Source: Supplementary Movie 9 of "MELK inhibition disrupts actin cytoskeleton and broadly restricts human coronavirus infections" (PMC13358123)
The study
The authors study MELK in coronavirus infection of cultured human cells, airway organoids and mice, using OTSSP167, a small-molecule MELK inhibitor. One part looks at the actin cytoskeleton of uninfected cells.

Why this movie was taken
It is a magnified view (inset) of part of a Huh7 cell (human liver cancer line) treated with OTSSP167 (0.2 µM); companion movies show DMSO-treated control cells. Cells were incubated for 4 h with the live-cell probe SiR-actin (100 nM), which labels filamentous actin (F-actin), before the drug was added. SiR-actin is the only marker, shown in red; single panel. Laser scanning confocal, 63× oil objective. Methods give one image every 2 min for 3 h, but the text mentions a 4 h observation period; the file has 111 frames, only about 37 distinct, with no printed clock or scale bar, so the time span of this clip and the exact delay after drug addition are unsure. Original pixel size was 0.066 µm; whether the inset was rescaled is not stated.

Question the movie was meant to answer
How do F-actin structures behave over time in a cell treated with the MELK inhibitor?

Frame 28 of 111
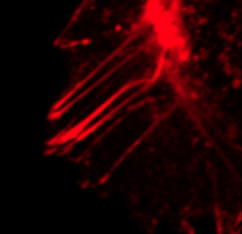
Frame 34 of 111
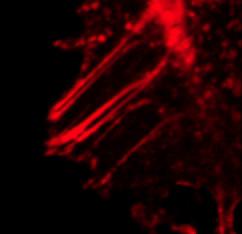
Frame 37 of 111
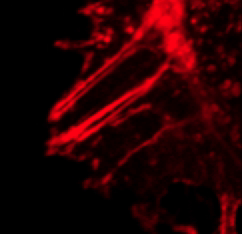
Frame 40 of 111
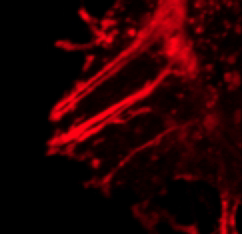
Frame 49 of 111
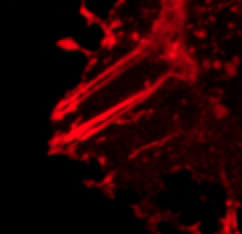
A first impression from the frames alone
A hole may open inside the lamella while a lumpy actin rim remains outside it. Seen: through frame 25 this area has faint haze and thin fibres. By frames 31-34 a patch as dark as the cell-free background appears. A lumpy actin border remains on its outer side, and a short bright arc lies on its inner rim. The inner arc breaks into puncta by frames 44-47, the gap enlarges, and the outer border thins later. The notes treat this as edge retraction or an F-actin-free gap. Known: when contractility falls (for example after RhoA inhibition of endothelial cells), thin cell sheets can dewet and open transcellular apertures, and rim actin can limit their growth. Inference: loss of the fan fibres could let the sheet dewet here. Simple retraction leaving tethers, a neighbouring cell's edge, or lamella lifting out of focus could look similar.

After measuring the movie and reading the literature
Gap between strands widens as cell edge retracts
In one treated cell, a dark "hole" is real, but the uncropped movie shows it growing from a gap that already lay between thin strands at the cell's edge, as that edge pulled back.

What cannot be tested here comes first. With one actin marker, one plane, one treated field and one control field, these files cannot show whether membrane spans the dark patch, who owns the strands, or whether the drug is the cause.

Thin parts of a cultured cell are held out by actin fibres and anchored points. When fibres are lost, the margin can pull in between anchors and leave strands behind. The question is whether this patch is that familiar process or a true hole opening inside a cell.

The patch is real. Pixels that later form it carried lamella signal at 44-46 min (mean about 20) and fell to 1.7 at 60 min, against a background of 0. It has a bright inner arc and a lumpy outer band, as the first reader said.

The inset hides the context. It is a crop of Supplementary Movie 7, matched at r=0.98, which has a clock and scale bar. Just below the crop, strands run towards a neighbouring cell. Between them a gap is visible from 32 min and enclosed from 38 min; it shrinks from 16.4 to about 7.7 um2 by 46 min. Between 46 and 50 min the lamella margin above it moves inward, and enclosed area rises to 20.7 um2, then 30.9 at 60 min and 49 at 116 min. The right-hand rim is a strand arm that existed beforehand; the left is leftover lamella.

Some measurements go against a simple widening. Only 6-11% of the later hole overlaps the earlier gap, only 34-43% of that gap lies inside the later hole, and most of the dark area had been lamella. At 48 min the gap is open or closed to the outside depending on threshold. I therefore put retraction beside an existing gap at about 75% for this single event, and separate nucleation at about 12%.

Other strand gaps exist in the treated field, but I did not track their origin. The DMSO field keeps stress fibres and broad sheets, yet also has gaps between cells, and an automatic window count gave more windows in DMSO, mostly dim cell interiors. So no drug effect is claimed; OTSSP167 also has other targets (abstract).

The paper displays the gap in Fig. 4d at 60 and 180 min but describes only aggregation and depolymerization. Lamella retraction after actin-disrupting drugs is known; endothelial tunnels are the nearest dewetting case. What is left is one more instance of a known kind.

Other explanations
1. New aperture nucleating in continuous lamella (dewetting), about 12%. For: growth is fast then slowing, transient actin-rich edge, small overlap with the earlier gap. Against: a gap was already open beside it and continuous with it at 48-50 min, the rim includes an older strand, closure at 48 min depends on threshold. The 2-min interval could miss a brief separate nucleation.
2. Actin-free but membrane-covered area, about 10%. For: SiR-actin is the only marker. Against: signal falls near background with a sharp edge while adjacent lamella brightens. Not excluded.
3. Lift out of focus, about 2%. For: single plane. Against: strands and inner edge stay sharp.
4. Display, bleaching or splice artefact, about 1%. Whole-field dimming is later; the separately encoded parent shows the same event. Compression blocks do affect faint haze before about 36 min.
5. A neighbouring cell's edge as part of the rim: compatible with the main reading. Strands run towards the lower cell; one marker cannot assign ownership.

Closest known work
Nearest: PMC12386929 (opened, passages): latrunculin or cytochalasin shrinks cultured cells, and high doses retract the lamella. Same: F-actin loss with lamella retraction. Differs: other drugs and cell lines; no ringed gaps in the passages read.
PMC5490010 (opened, passages): transcellular tunnels in endothelium after toxin-driven relaxation of actomyosin; F-actin gathers at the opening's edge as it grows. Differs: opens within an endothelial cell, with a cable and lamellipodia that close it.
PMC10959525 (abstract only): caveolin-1 limits tunnel widening in endothelium.
PMC4833387 (abstract only): OTSSP167 also hits Aurora B, BUB1 and Haspin.
Left as new: only the particular instance, a ringed gap at a retracting edge in one OTSSP167-treated Huh7 field.

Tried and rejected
Counting all enclosed dark windows in whole fields: did not separate the fields in the expected direction (10-20 in treated, 23-33 in DMSO at threshold 8; 9-19 and 12-29 at threshold 4), because dim cell interiors count as windows; so there is no quantitative support for a drug effect. Line-by-line tracking of the inner edge: jumps between dark runs before about 68 min, so not used. Upper-rim values at 40-48 min are missing or unreliable because the selected component was absent or the outside. Literature searches for aperture opening or arborised retraction in cancer cells gave no closer match; limited searches, not proof of absence.

